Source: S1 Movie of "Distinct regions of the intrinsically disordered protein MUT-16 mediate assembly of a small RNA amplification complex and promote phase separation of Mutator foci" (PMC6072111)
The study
The authors study MUT-16, a largely disordered protein needed for small RNA amplification and RNA silencing. In earlier work it was found in perinuclear germline foci, called Mutator foci, near nuclear pores and P granules. They use deletions, protein fragments, overexpression and physical or chemical treatments to ask how these foci assemble and what their material properties are.

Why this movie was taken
It belongs to the heat-stress experiment. Animals expressing MUT-16::GFP were put at 30°C for 6 hours from the L4 stage, moved straight to slides and filmed at room temperature (about 21°C); the first image was taken no more than 5 min after removal from 30°C. Single greyscale panel; brightness reports MUT-16::GFP. Per the methods, images were taken every 3 min for 60 min (21 frames) on a DeltaVision Elite with a 60x objective. Elapsed minutes are printed at bottom left (00 to 60). No scale bar; no untreated animal is shown.

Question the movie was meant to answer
How is MUT-16::GFP distributed in germ cells after heat stress, and does this change during an hour at room temperature?

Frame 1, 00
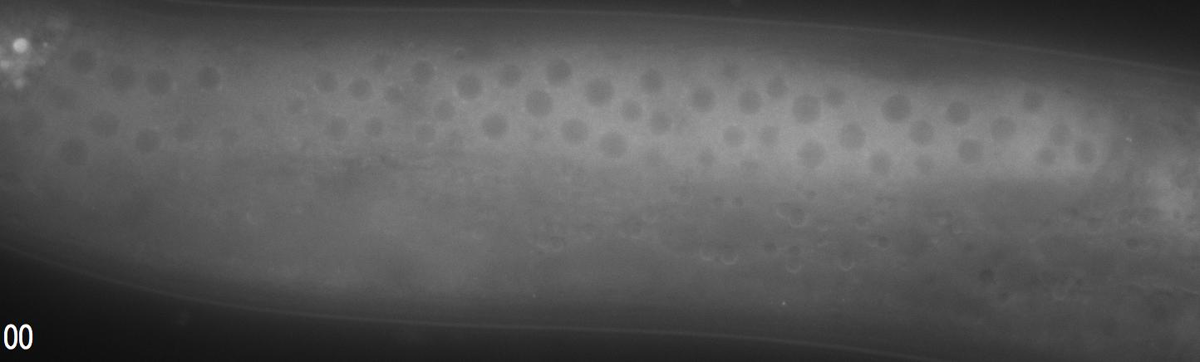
The germline in this gonad arm is a syncytium, with nuclei set in cytoplasm that opens onto a shared core. In earlier work, MUT-16 gathers in foci beside nuclear pores, adjoining P granules, and recruits the machinery that amplifies small RNAs for silencing. Much of MUT-16 is disordered, and the foci may be condensates held together by many weak contacts. If so, warming could shift the balance toward dissolved protein, and cooling could let it condense again. The hour at about 21°C tests that reversibility.

Just after 6 hours at 30°C, MUT-16::GFP is mostly dispersed. The germ cytoplasm carries a smooth, raised signal, and the nuclei stand out as darker discs because they hold less of the protein. Their edges lack the distinct bright foci expected from earlier work; the close-up shows at most faint specks, barely above background. The nuclei are resolved well enough that poor focus is unlikely to hide bright foci throughout. The cytoplasmic signal suggests that much of the protein persists rather than having been degraded, although autofluorescence contributes an unknown share. The bright granules at one end are probably gut autofluorescence. With no untreated animal here, attributing the dispersal to heat relies on that earlier work.

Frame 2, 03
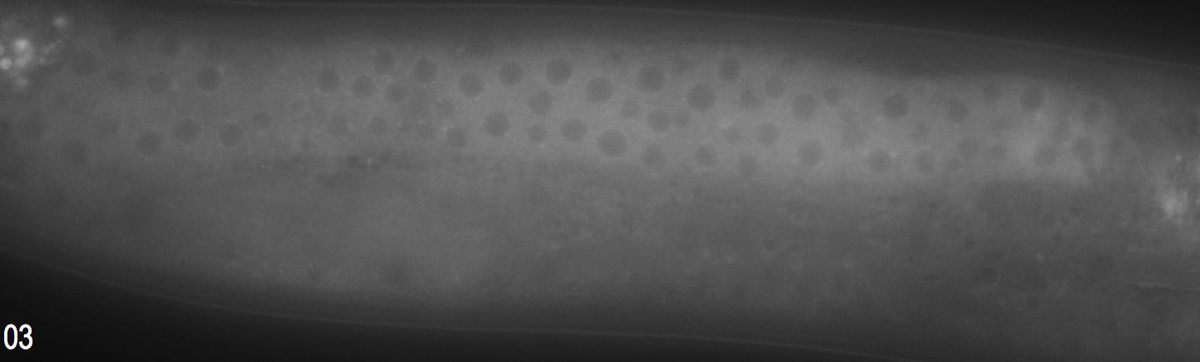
MUT-16::GFP is still dispersed three minutes into the recording. The germ nuclei remain dark discs in evenly lit cytoplasm, and no foci that stand out from background have appeared at their edges. A worm this thin should reach slide temperature within about a minute, so cooling alone has not brought visible foci back within at most about 8 minutes of leaving 30°C. Rebuilding may therefore be limited by something slower than heat loss, such as nucleation at the nuclear pores, growth of clusters still too small to resolve, or recovery of heat-stressed protein or its partners. It is too early to tell these apart, or to say that the dispersal is irreversible.

The cytoplasm is somewhat dimmer, but without foci this is not evidence that MUT-16 is leaving the dissolved pool. The nuclei and surrounding tissue dim too, and some nuclei sharpen while others fade, so bleaching and a small focal shift are likelier.

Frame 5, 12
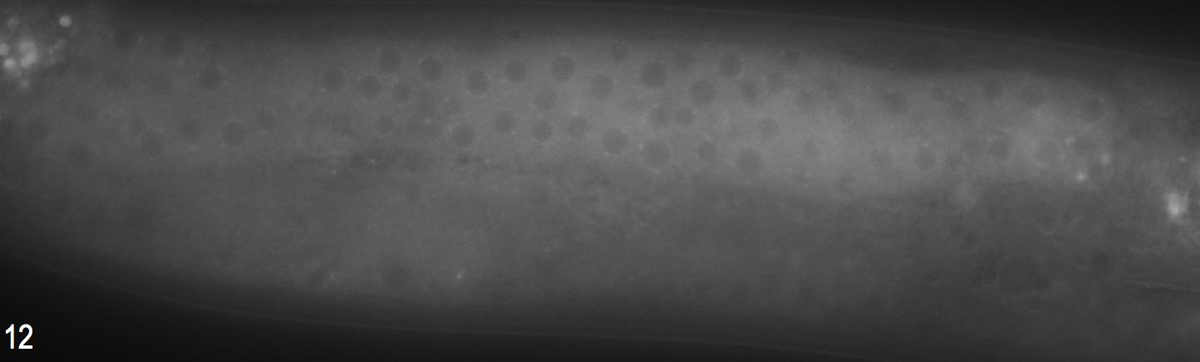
Most MUT-16::GFP remains dispersed through the germ cytoplasm at 12 minutes, at most about 17 minutes after leaving 30°C. Nuclei in the middle of the arm are still dark discs without a ring of bright foci. A few faint specks now touch the edges of some nuclei, where Mutator foci would be expected, and they are slightly clearer than at 6 or 9 minutes. They could be the first small clusters condensing. At the arm's rounded, brighter end, two larger and much brighter points also stand out beside the last nuclei, having been barely detectable three minutes earlier. So sudden a gain probably reflects a shift of the focal plane, which also sharpens granules outside the germline and fades several nuclei; the points could be foci that lay just out of focus, or autofluorescent granules at the gonad's edge.

If the faint specks are new foci, they should persist and brighten beside the same nuclei. For now, the delay strengthens the case that something slower than cooling limits reassembly, without showing whether that is nucleation, growth or recovery of heat-stressed components.

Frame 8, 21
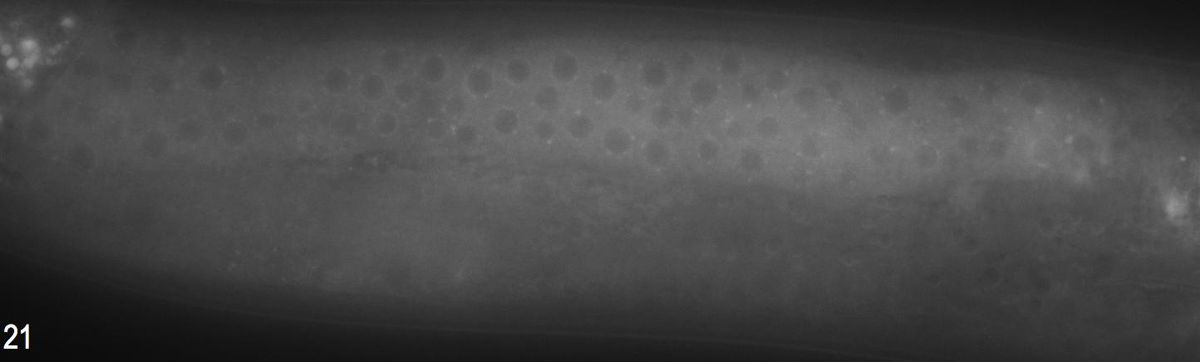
MUT-16::GFP is probably starting to gather again at the germ nuclei, at most about 26 minutes after leaving 30°C. Small bright points now sit at the edges of several nuclei in the middle of the arm and toward its brighter end. They are more numerous than at 12 minutes, having become gradually clearer rather than appearing all at once. Position supports the reading as early Mutator foci: in the middle of the arm about two thirds of the clearer points lie against nuclear edges, twice what random placement would give, as expected if MUT-16 condenses at preferred perinuclear sites instead of anywhere in the cytoplasm.

Focus still matters, because many nuclei have sharpened while the brightest point near the arm's rounded end, sharp at 12 and 15 minutes, has blurred. Yet nuclei were also well resolved at the start with hardly any points, so a focal shift alone is a weaker explanation than before. The cytoplasm remains bright, so most of the protein is still dispersed. The slow, patchy onset fits gradual nucleation and growth, or uneven recovery of heat-stressed partners, and does not separate them.

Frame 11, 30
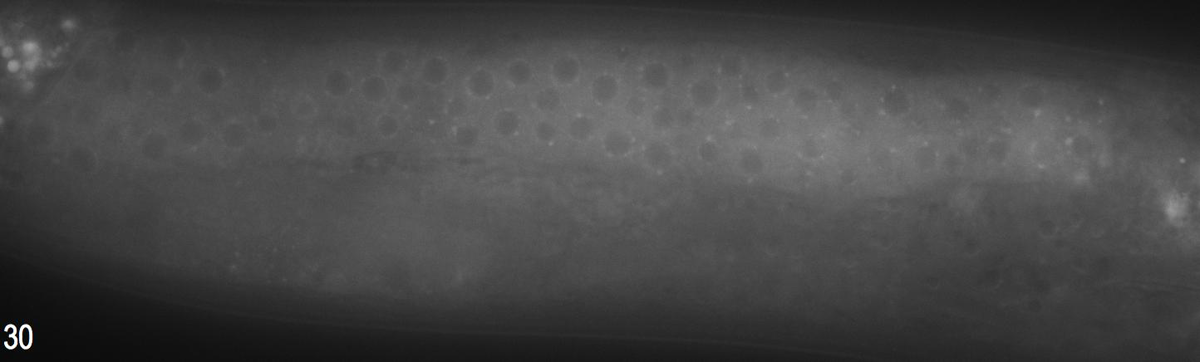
MUT-16::GFP foci are now persisting at the germ nuclei, at most about 35 minutes after leaving 30°C, which is the test set at 12 minutes. In the middle of the arm and toward its brighter end, most points seen at 21 minutes stay against the same nuclei at 30, and enough others have joined them to raise the number of detectable foci by more than half. The focal plane is now steady, so persistence and gain at fixed nuclear positions make true reassembly much more likely than chance specks. They also suggest that the clusters are anchored, probably near nuclear pores or P granules, rather than drifting in the shared cytoplasm.

Recovery is slow and partial. Individual points brighten only modestly, most nuclei in the plane carry none, one or two, and the cytoplasm remains bright, so most MUT-16 is probably still dispersed. The gradual appearance of sites fits slow nucleation, though small clusters growing past the detection limit would look the same.

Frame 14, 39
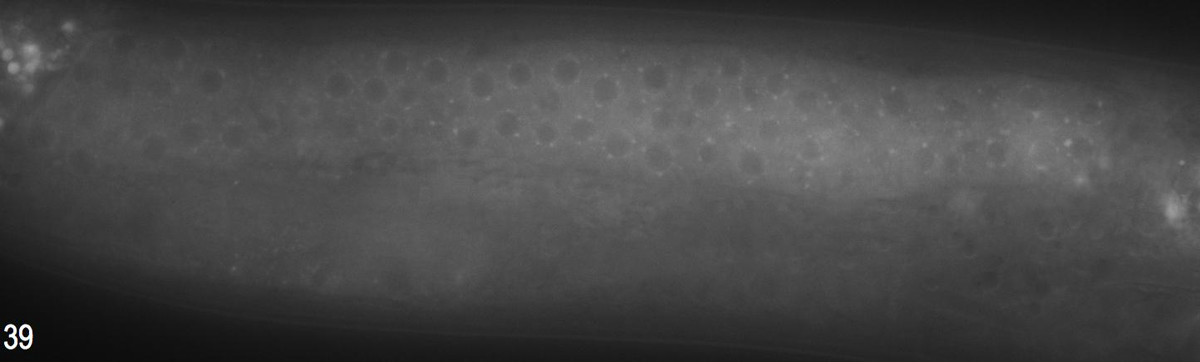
MUT-16::GFP continues to collect at the germ nuclei, at most about 44 minutes after leaving 30°C. Toward the brighter end of the arm, existing foci hold their places, and the most prominent one stays against its nucleus and stands out about 40% more than at 30 minutes. The middle of the arm gains too: its clearly bright foci rise by about half, and many nuclei there now carry three or more in this plane. No foci visibly drift together or fuse, so the gain probably comes from MUT-16 joining anchored sites out of the surrounding cytoplasm. That pool is not visibly depleted, as expected while the foci hold well under 1% of the light from the germline.

The clearest foci lie where the cytoplasmic signal is strongest, while nuclei toward the dim end show few or none. Condensation that depends on concentration would give this pattern, because a richer supply of MUT-16 favours clustering. Germ cell stage is a strong alternative: in unheated adults, Mutator foci are bright in the mitotic tip and transition zone and dim in early and mid-pachytene [PMC7534428], and the rounded, brighter end is probably the distal tip. Tissue depth or focus could add to it.

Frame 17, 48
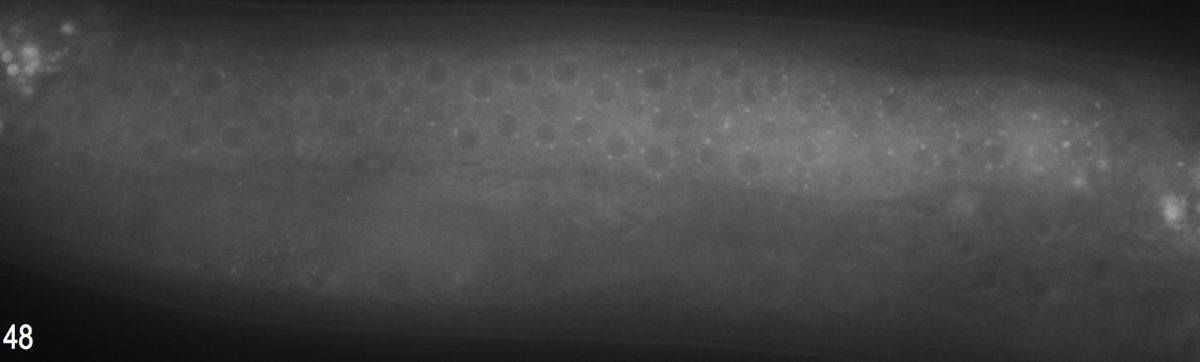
MUT-16::GFP keeps gathering at the nuclei, at most about 53 minutes after leaving 30°C. In the brighter end and the middle of the arm, detectable foci increase by about a quarter over these nine minutes. Most points persist from one frame to the next, so the gain is more than flicker. Existing foci also brighten a little on the whole, including the prominent one, which stays beside the same nucleus with its smaller neighbours around it. Nuclei toward the dim end gain only a few weak points.

Small foci persist and grow beside the large one, and none visibly fuse. Over this interval there is thus no sign of coarsening, in which larger droplets grow at the expense of smaller ones; perinuclear anchoring probably keeps the sites separate. The cytoplasm keeps almost the same brightness, so neither bleaching nor a shortage of dispersed MUT-16 is likely to be holding the foci back. Gradual filling of binding sites, or slow return of heat-stressed partners, could set the pace.

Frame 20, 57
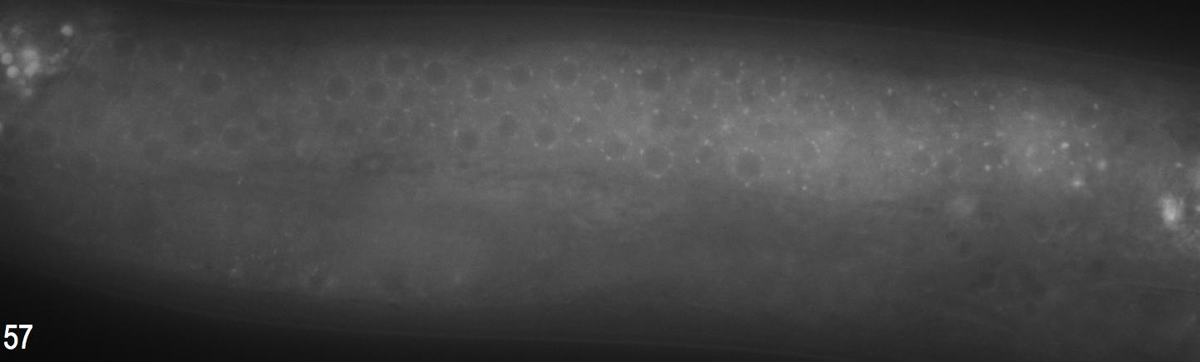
MUT-16::GFP foci are still increasing in the brighter end of the arm at most about 62 minutes after leaving 30°C, while the gain in the middle is slowing. Toward the rounded, brighter end, the prominent focus and its neighbours stay beside the same nuclei, foci become about a fifth more numerous, and the bright points next to the last nuclei stand out more. In the middle of the arm the rise is small, but many nuclei there now carry several foci in this plane. Nuclei toward the dim end show few, mostly faint ones. No fusion is visible.

Compared with the start, when nuclei were similarly resolved but nearly bare, the hour supports at least partly reversible dispersal. Dissolving with warmth and re-forming with cooling fits a condensate held by weak contacts better than a stable aggregate, which heat usually promotes. In simulations, disordered MUT-16 segments likewise condense when cool and disperse when warm [PMC12709416]. The foci probably draw mainly on existing dispersed MUT-16, since newly made GFP needs time to mature, though some new protein could contribute late. Whether silencing returns with the foci is not tested here.

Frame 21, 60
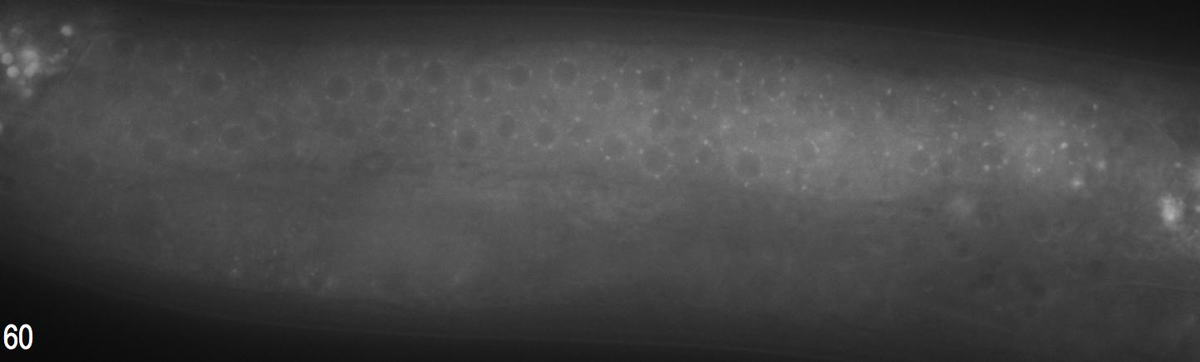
MUT-16::GFP distribution did not visibly change in the last three minutes, at most about 65 minutes after leaving 30°C. The foci in the middle and brighter end of the arm stay beside the same nuclei, including the most prominent one, with no net change in number or brightness. A few single points fade and others strengthen, as expected from noise and small movements rather than renewed dissolving. At the dim end, some nuclear outlines become slightly clearer but only weak points sit at their edges, so poor focus alone probably does not explain the scarcity of foci there.

The hour therefore ends with many anchored foci around nuclei in the middle and brighter end, few at the dim end, and a bright cytoplasm, consistent with slow, substantial but uneven reassembly. The bright cytoplasm alone does not show that recovery is incomplete, because a dispersed MUT-16 pool can coexist with Mutator foci. Three minutes without change is too short to call a plateau, and a longer recording beside untreated animals would be needed to say how complete the recovery is.

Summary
In the syncytial germline, MUT-16 can be dispersed in shared cytoplasm or gathered in Mutator foci beside nuclei, where, in earlier work, it recruits small RNA amplification machinery. At 00, at most 5 min after leaving 30°C, MUT-16::GFP was dispersed: nuclei were dark discs in bright cytoplasm, almost without foci. Little had changed at 03, though so thin an animal should already have cooled. Faint specks touched some nuclei by 12, were more numerous by 21, and persisted beside the same nuclei by 30. From 21 to 57, detectable foci in the middle and brighter end of the arm rose about 2.5-fold, without visible fusion; 60 looked much the same. By the end many nuclei there carried several foci, while those at the dim end had few, mostly faint ones. The cytoplasm stayed bright. MUT-16 therefore probably condenses slowly at anchored perinuclear sites, largely from existing protein. Weak, temperature-sensitive contacts would explain this, as simulations of MUT-16 segments suggest [PMC12709416], but the movie does not test them directly.

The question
Soon after heat stress, MUT-16::GFP is mostly diffuse in germ cytoplasm and lower in nuclei (00). During the hour, some of it returns to perinuclear foci: faint at 12, persistent at 30, many and clear at 48 to 60. The movie partly answers the question. Initial dispersal and the later appearance of foci are clear; the completeness of recovery is not. Focus shifts in the first 20 min complicate the onset, but nuclei were sharp and nearly bare at 00, and foci kept increasing after 21 while focus and overall brightness were steady. Bright cytoplasm does not mean failed recovery: in the study's photobleaching movie, foci also sit within a diffuse pool. One animal, without an untreated control, cannot prove that heat caused dispersal or define full recovery.

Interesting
First, foci lag behind cooling by tens of minutes, yet in the photobleaching movie one existing focus regains about half its signal in some 45 s. Supply of MUT-16 to a site is therefore unlikely to set the pace; nucleation, growth past the detection limit, or recovery of stressed partners could. I am fairly confident of the lag, not its cause. Z-stacks with faster imaging, varied heating times and a tagged partner would help, as would blocking translation to test the need for new protein.

Second, foci recover best where cytoplasmic signal is strongest. Local MUT-16 concentration could favour condensation, but stage may matter as much: unheated adults have bright foci in the mitotic tip and transition zone and dim ones in early and mid-pachytene [PMC7534428], and the rounded, brighter end is probably the distal tip. The gradient may thus be normal rather than a recovery pattern. Mapping stage with DNA staining in heated and unheated animals, and comparing MUT-16 doses, would test it.

Third, foci of unequal brightness coexist without visible fusion or coarsening, and small ones grow beside large ones. Perinuclear anchoring could keep them apart. I am moderately confident for trackable foci, but 3 min gaps may miss events. Fast volumetric tracking with a nuclear pore marker, photobleaching recovery, and disruption of pores or P granules would test anchoring and exchange.

